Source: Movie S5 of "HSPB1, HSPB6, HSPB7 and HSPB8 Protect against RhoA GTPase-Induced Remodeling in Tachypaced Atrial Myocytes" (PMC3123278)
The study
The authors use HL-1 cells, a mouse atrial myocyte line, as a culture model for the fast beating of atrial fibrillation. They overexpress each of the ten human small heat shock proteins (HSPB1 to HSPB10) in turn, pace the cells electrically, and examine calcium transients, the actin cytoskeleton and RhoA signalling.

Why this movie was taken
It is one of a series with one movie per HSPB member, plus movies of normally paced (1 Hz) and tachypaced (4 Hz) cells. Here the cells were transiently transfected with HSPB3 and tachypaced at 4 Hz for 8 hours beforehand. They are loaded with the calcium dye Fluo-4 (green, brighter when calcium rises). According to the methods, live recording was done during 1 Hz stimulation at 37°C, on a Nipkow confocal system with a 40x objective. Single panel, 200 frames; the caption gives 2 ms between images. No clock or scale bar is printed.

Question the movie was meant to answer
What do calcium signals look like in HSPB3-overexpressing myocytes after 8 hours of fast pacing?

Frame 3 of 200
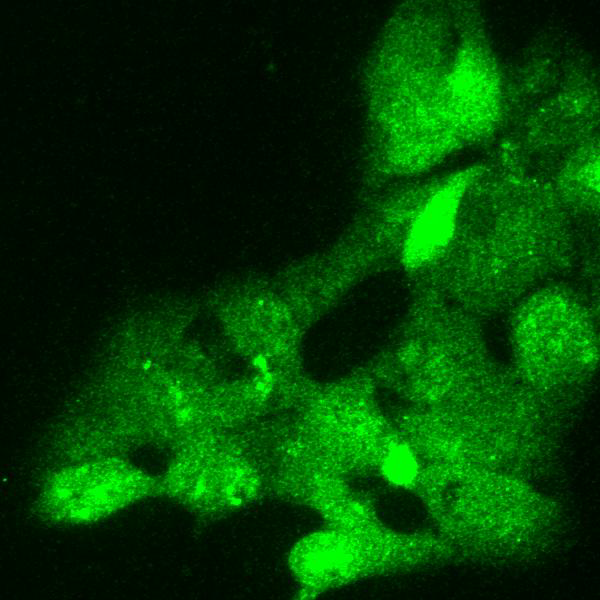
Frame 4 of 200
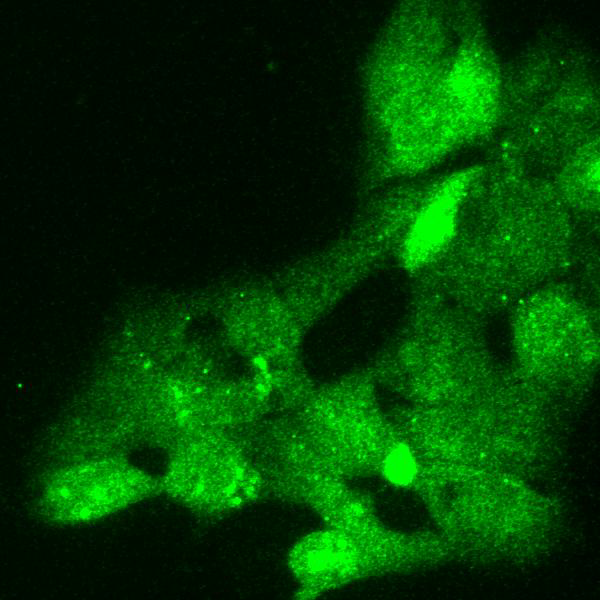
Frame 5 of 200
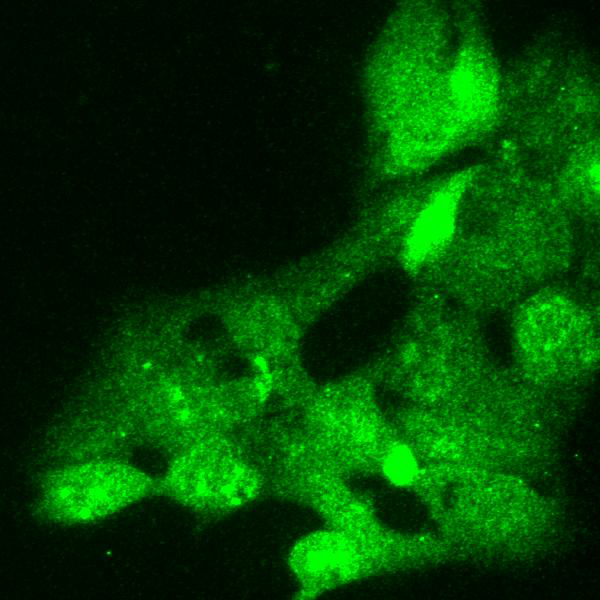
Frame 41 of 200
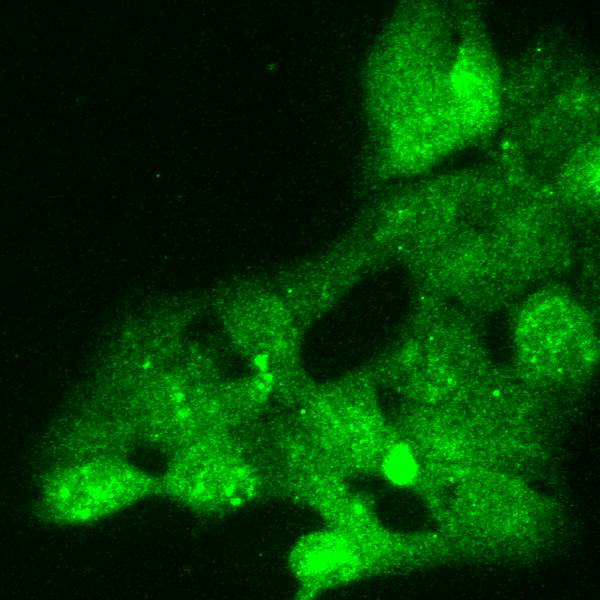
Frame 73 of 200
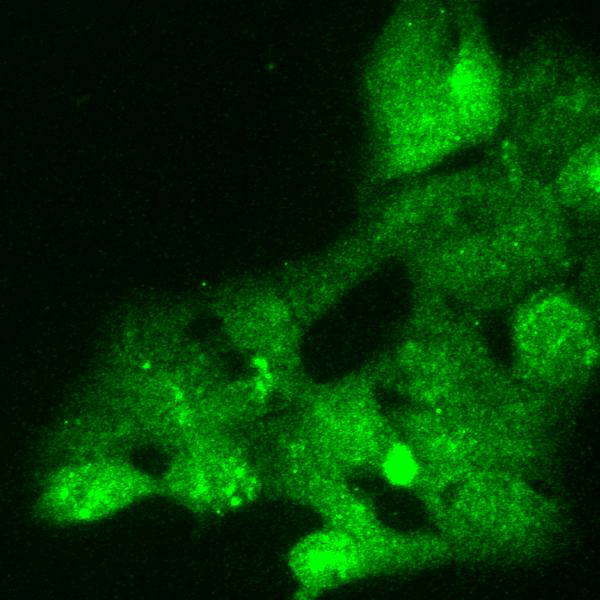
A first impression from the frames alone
A local calcium rise much larger than the paced beat of the same cell, lasting beyond one beat. A short streak brightens at about frame 32, is clear at frame 35, is broader and softer by frames 40-52, and subsides by about frame 80. My notes measured about 1.5-1.7 times the earlier level, against only about 8% for the paced beat in this cell. If the signal is calcium, the cell still has a calcium source that the stimulus does not recruit, so weak beats here need not mean empty stores. Poor capture, reduced L-type trigger or weak coupling to ryanodine receptors become plausible. Its slow course and broadening would fit local store release or IP3-receptor release with diffusion, but the source is a guess.

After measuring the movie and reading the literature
A local calcium flare outlasts the paced beat
In one weakly responding cell of a heart-muscle culture, a small spot of calcium dye suddenly brightened by about 70%, dimmed and recovered twice, and faded over about one and a half seconds, whereas a paced beat brightened the same cell by only a few percent.

What cannot be tested comes first: without blockers, calcium-free medium, caffeine or depth sections, the source of this calcium signal is unproven. It is one event in one cell.

The event itself is real. In a broad, flat HL-1 cell beside a fading spindle-shaped cell, a small oblique line brightens at frame 32, reaches about 1.7 times the rest of the cell at frames 35-37 and returns to baseline by about frame 100. Flicker was removed and no patch pixel is saturated.

It is not one smooth swell. Testing each step against quiet frames supports three pulses, at frames 35-38, 45-48 and 59-62, with dips between them (z at least 3.6 in size); a fourth is not supported. Beats come 30 frames apart, so if pacing was 1 Hz as the methods say, a frame is about 33 ms, not 2 ms, and the event lasts about 1.6 s. It starts two frames before a beat. At later beats the mid-cell brightens by about 4% and the patch site by 1.3±0.7%.

The signal starts small, spreads while its total grows, and reaches successive rings later and more weakly. A local source with diffusion would do this. I favour spontaneous store release that fails to ignite the cell, at about 58%.

Some measurements go against it. The centre shifts about 18 px toward the spindle side, so the site is not strictly fixed. The patch lies within 14° of the spindle's axis. The covariation of the two patch halves is no stronger than before the event (z=1.1), so I dropped it. An overlapping thin process stays the main rival, and membrane entry is also open; no earlier rise crosses the corridor from the spindle.

None of five other movies shows such a patch (0 of 5), and the same detector recovers 39 of 39 copies injected into them. Slowly fading, unpaced cells do occur in two. Nothing here can be attributed to HSPB3 or tachypacing.

The wider inference about non-empty stores does not follow from one spot. It has been tested directly elsewhere: tachypaced HL-1 cells have smaller transients, irregular prolonged releases and about twice the caffeine-releasable calcium. Long-lasting local sparks are known too. The source paper's calcium figures that I opened (1, 3 and S1) show only whole-cell beats. What remains new is the confined, three-pulse form in one HL-1 cell: an unreported example of a known kind.

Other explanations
1. Thin process of the spindle or another cell, above or below the broad cell, lighting up (about 22%). For: axes 14° apart, about 50 px away, spindle still fading, centre drifts toward the spindle side. Against: starts small and spreads; graded profile against the spindle's steep edge; no outline before or after.
2. Local calcium entry through the membrane, possibly prompted by the spindle cell (about 12%). For: timing and proximity. Against: the corridor between them shows no earlier rise; at 450,262 and 455,255 signal rises with or after the patch. Pixels cannot separate entry from release.
3. Moving or out-of-focus object (about 5%). For: the 18 px shift. Against: neighbouring structure stable, pulses, texture returns.
4. Exaggerated local paced beat (about 2%). Against: precedes the beat; site answers later beats by 1.3±0.7%.
5. Flicker, compression or saturation (about 1%). Against: no saturated pixels; correlation with flicker -0.01.

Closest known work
Nearest: PMC9849166 (opened). Tachypaced HL-1 cells (10 Hz, 6 h), Fluo-4: irregular, larger and more prolonged releases, transients about 60% of control, caffeine release about doubled. Same: cell line, dye, tachypacing, weak transients with releasable stores. Differs: whole-cell regions, no external pacing during recording, no HSPB3, no subcellular map. Left as new: only the confined, three-pulse subcellular form in one HL-1 cell.
PMC4701461 (opened): long-lasting sparks of hundreds of ms to seconds "widely observed", some near the nucleus. Same: long local release. Differs: ventricular model.
PMC8063103 (opened): calcium silencing after rapid atrial pacing, L-type current dominant. Differs: rabbit model, no local flare.
PMC7253181 and PMC3163583 (abstracts only): IP3 puffs at fixed clusters; sparks of 1.45 times baseline in trout atrial cells.

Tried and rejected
Flicker, saturation and sliding object as causes. A fourth pulse: not supported. Covariation of patch halves as evidence: withdrawn, z=1.1 against the frames before. A strictly fixed site: withdrawn, centre shifts about 18 px. Periodicity: broad peak near 12.7 frames, record too short. A wave crossing from the spindle: no earlier rise in the corridor, although spindle glare limits this close to its edge. Repeat at later beats: none after frame 100. Other movies: 0 of 5, with 39 of 39 injected copies recovered. A first detector without beat removal was unusable in movies with strong beats, because the beats themselves were flagged.

